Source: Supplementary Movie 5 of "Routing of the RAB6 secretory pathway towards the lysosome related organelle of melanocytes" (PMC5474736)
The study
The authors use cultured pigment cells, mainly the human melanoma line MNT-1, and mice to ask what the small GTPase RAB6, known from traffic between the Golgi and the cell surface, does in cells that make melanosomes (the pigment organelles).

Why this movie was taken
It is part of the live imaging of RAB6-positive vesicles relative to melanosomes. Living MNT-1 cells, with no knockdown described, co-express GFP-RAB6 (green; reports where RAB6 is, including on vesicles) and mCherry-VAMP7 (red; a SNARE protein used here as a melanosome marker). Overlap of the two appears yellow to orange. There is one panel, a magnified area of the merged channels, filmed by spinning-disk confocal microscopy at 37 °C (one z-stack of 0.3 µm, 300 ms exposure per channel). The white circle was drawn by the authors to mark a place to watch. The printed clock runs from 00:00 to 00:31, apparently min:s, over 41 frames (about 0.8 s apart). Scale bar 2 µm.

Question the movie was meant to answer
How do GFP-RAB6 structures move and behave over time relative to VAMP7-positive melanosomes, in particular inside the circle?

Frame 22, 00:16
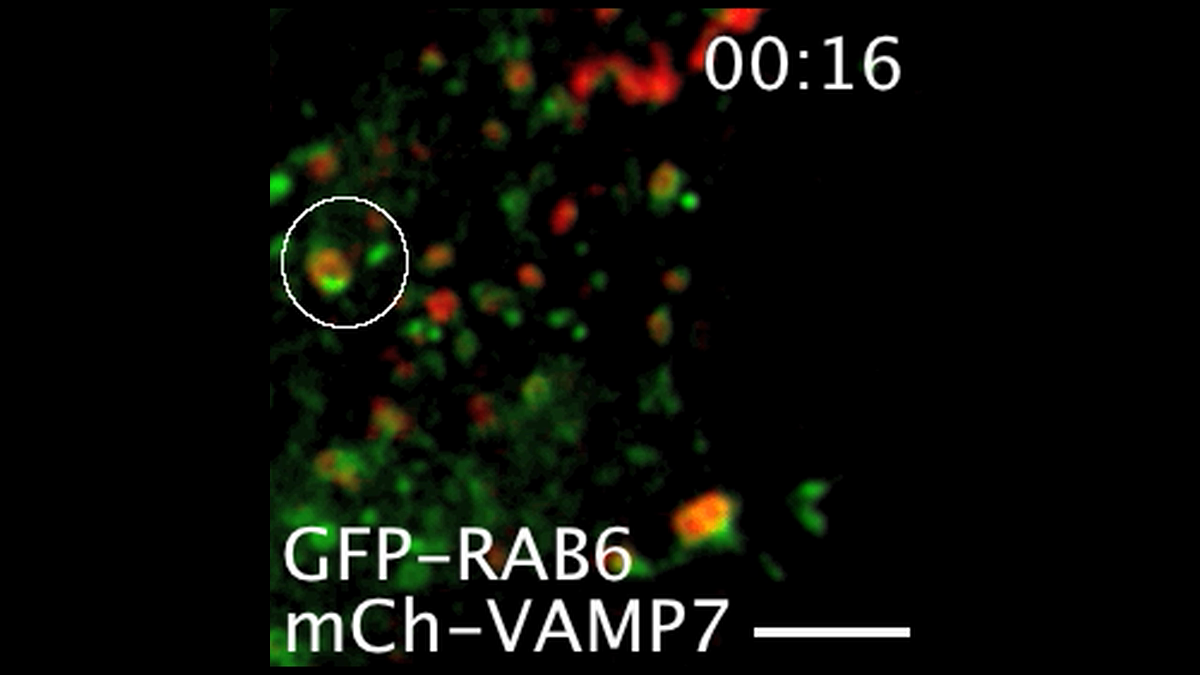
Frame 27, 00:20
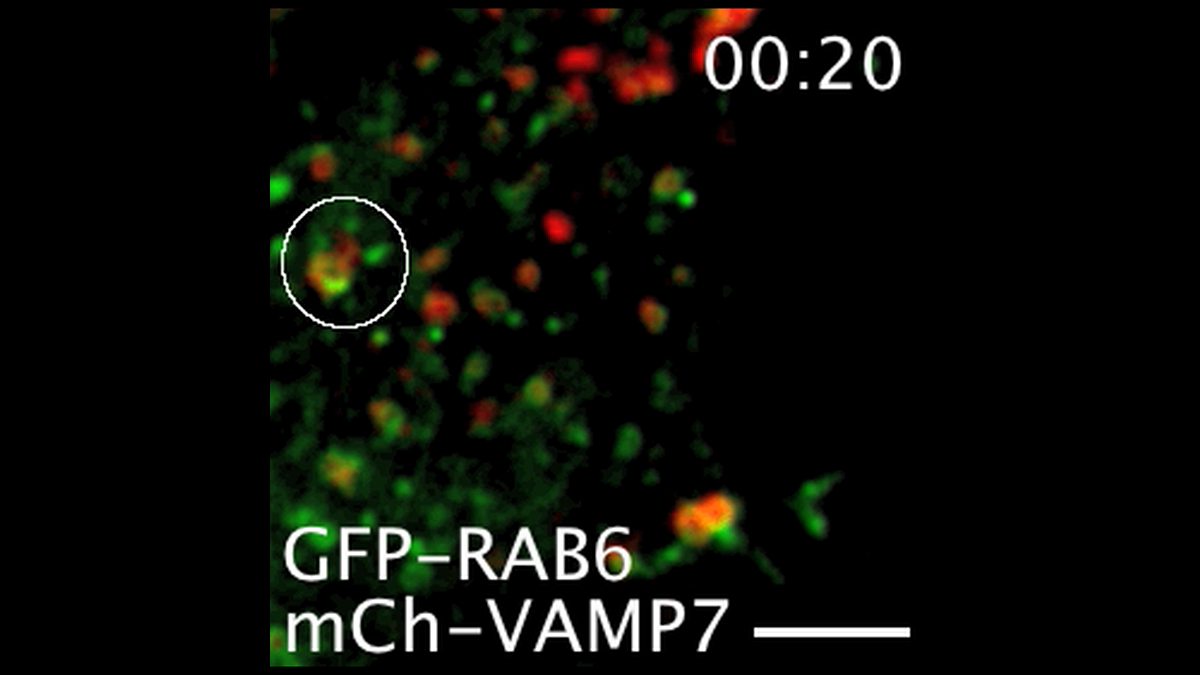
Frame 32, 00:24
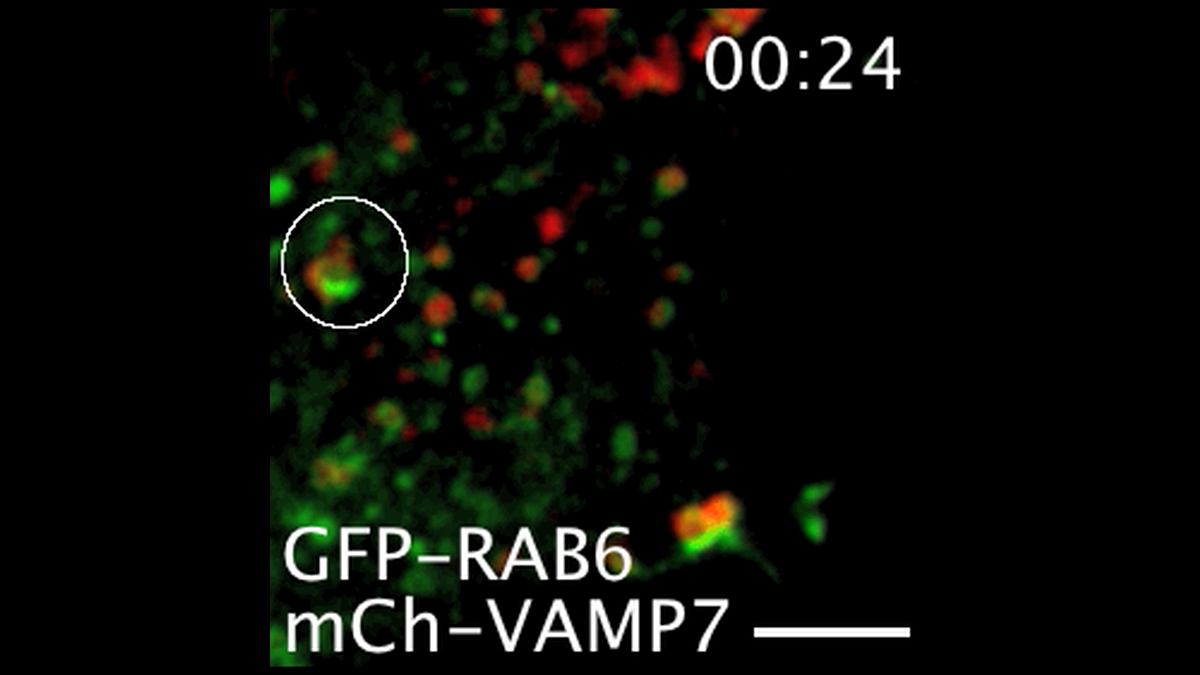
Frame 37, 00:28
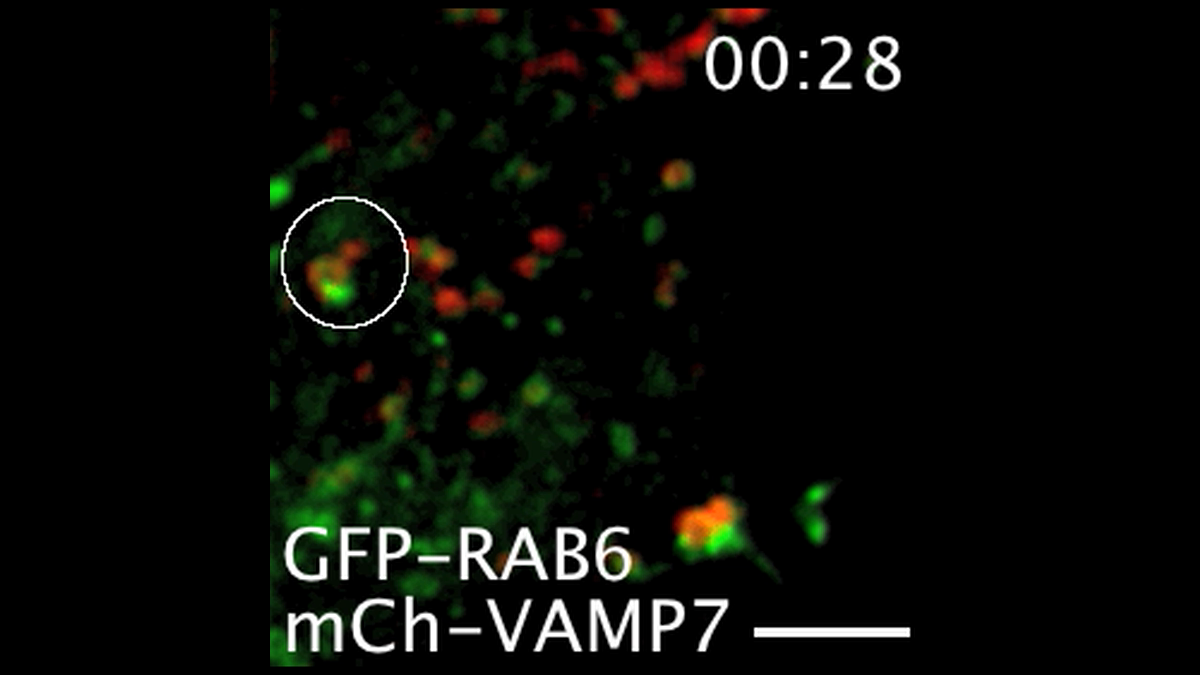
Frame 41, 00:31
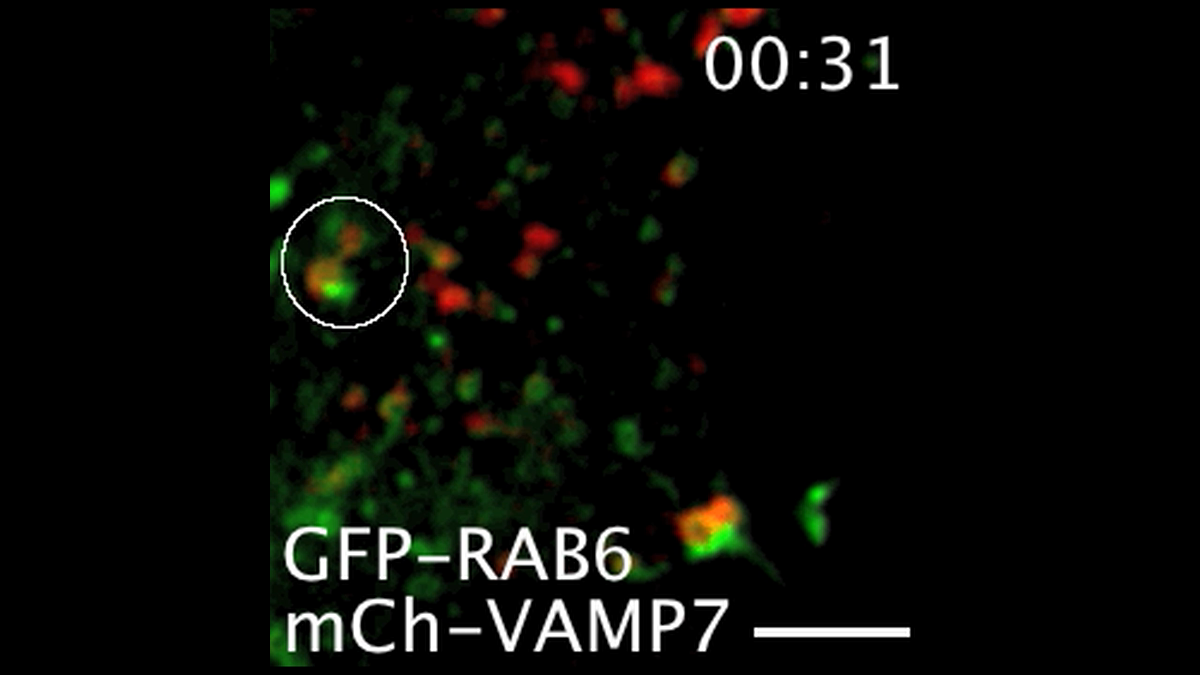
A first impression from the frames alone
A second RAB6 carrier probably ends at the same pole that already holds the first. Seen: a RAB6 spot appears on the near flank in frame 14 and sits on the lower flank from frames 15-17. The rod-shaped carrier approaches from the upper side, streaks along the flank in frames 30-31, and the lower RAB6 cap looks larger and brighter from frame 32 on. Inference: the carrier bypasses nearer membrane and joins the occupied pole, as expected for a localised tether or fusion site, homotypic RAB6 membrane capture, or a microtubule ending there. A fixed docking hotspot on a melanosome is not stated in the background.

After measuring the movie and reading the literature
Second RAB6 carrier joins one already docked
On one pigment organelle, a second RAB6-marked carrier arrives and appears to merge with a carrier already parked on its edge; the authors had already described this same event, and a single case cannot show that the spot is a fixed docking site.

RAB6 marks carriers that leave the Golgi and, in pigment cells, pause at melanosomes. The reader noticed a second carrier ending on the same edge of a circled melanosome that already held one. I find one clear event, on 1 of 16 melanosomes followed for at least 25 frames.

Fusion itself, ELKS, microtubules and melanosome rotation could not be tested, so the cause of the meeting place is untested.

What is seen: a green spot touches the right flank in frame 14, slides to the lower flank by frames 16-17 and stays. A rod waits about 0.6-0.75 µm from the melanosome centre until frame 29, tips down in frame 30, becomes a streak touching the cap in frame 31 and is gone in frame 32. The cap's area above 150 grey levels goes from 261±16 px (max 292) to 333±28 px (min 297). The cap gains 58-94% of the signal lost by the rod, depending on threshold. The same melanosome, a nearby static spot and the whole field dim meanwhile, so a general brightening is unlikely.

Against this: the match is incomplete at low thresholds; area ranges overlap at thresholds 120 and 200; the cap shrinks again somewhat after frame 32; display clipping makes "brighter" barely measurable; and an object at the far right does brighten. Merging or tight apposition still fits best, about 85%.

A fixed docking hotspot is not shown. Both carriers came from the same side, so the second may simply have run into the first. The first slid after touching, so touching and resting sites differ. The two may even be fragments of one carrier, since one rod in frame 13 is followed by two spots in frame 14. A cluster at the lower right may show a similar arrival but is confounded; another paused dot vanishes without visibly joining. My scan for further cases could not separate merging arrivals, so it is weak either way. The other movies opened could not test it.

The event is not new. Fig. 3b shows two arrows becoming one, and the authors' reply to reviewers says the two RAB6 vesicles merged. They add that they then moved away, not seen by frame 41. Fig. 3b appears to use every second frame under 0.8 s labels, so its times may be half the movie clock (inference). Supplementary Fig. 3a shows another carrier stopping at a melanosome; Fig. 5 shows that RAB6 on melanosomes depends on ELKS, but not where on the rim. Repeated RAB6 tracks and ELKS capture are known elsewhere.

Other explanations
1. Rod leaves focus while the cap grows alone (about 8%). For: single plane; rod already dim in 17-19; only 58% of its signal is recovered at threshold 60. Against: streak linking rod and cap in frame 31; cap stable beforehand.
2. Focus or display gain (about 3%). For: Y-shaped object brightens. Against: the same melanosome, left static spot and field dim.
3. The two carriers are halves of one that split at frames 13-14 and rejoined (about 15%; compatible with merging). For: one bright rod in 13, two spots in 14. Against: faint green already upstream in 12-13. Sampling cannot decide.
4. Fixed docking hotspot (about 15%). For: both end on the same flank. Against: the first touched at 9° and slid, so touch site is not rest site; only two arrivals on one melanosome; a resident carrier on a shared path predicts the meeting. Of 3 other melanosomes with two bright green episodes, 1 had both on the same side (in bright background, unverified by eye), 1 wandered around the rim and 1 was the confounded cluster.
5. Chance. Not excluded with two arrivals from the same side.

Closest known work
PMC5474736 (opened; source and its Peer Review File): the same event, described as two RAB6 vesicles merging on a melanosome. Left as new: only the signal balance (58-94%) and the slide of the first carrier.
PMC6605799 (opened, passages): RAB6/ELKS-dependent secretion hotspots near focal adhesions, the same tracks used repeatedly by successive carriers; same principle, but at the plasma membrane of HeLa cells.
PMC7360120 (opened, passages): stationary ELKS1 captures mobile Rab6 cargo at nerve terminals, and ELKS1 put on mitochondria gathers vesicles there; different membrane.
PMC10267580 (opened, passages): ELKS1 condensates gather Rab6B-coated liposomes on their surface; not melanosomes.
PMC7710357 (abstract only): Rab6 vesicles carried to microtubule plus ends.
PMC5681557 (abstract only): granule-granule fusion in mast cells, Rab5 not Rab6.

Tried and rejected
- A check cap sums (gain 16.2k vs loss 13.1k) rejected: the cap mask did not exclude the white circle. Redone in checks.
- Rank-test p values not used: frames are not independent.
- Scan of all melanosomes for bright green episodes: 16 tracked at least 25 frames, 6 with an episode. It finds the known circled cap (frames 14-41), but as one episode, so it cannot separate a merging arrival from the resident cap; its lack of more cases is weak evidence.
- Lower-right cluster as a second case: a green spot arrives at frames 29-30 and green-dominant signal rises from 28k to 79-99k. Rejected as clean: the rise far exceeds the spot's 17k, signal was already 129k in frame 1, and a nearby object brightens.
- Dot beside the upper melanosome: present to frame 28, gone at 29, no obvious brightening of the melanosome. A nearby pause need not end in joining.
- Movie 6: NPY blobs merge and shift round the left and lower flank; different marker, crowded.
- Literature searches found no closer paper than the source.

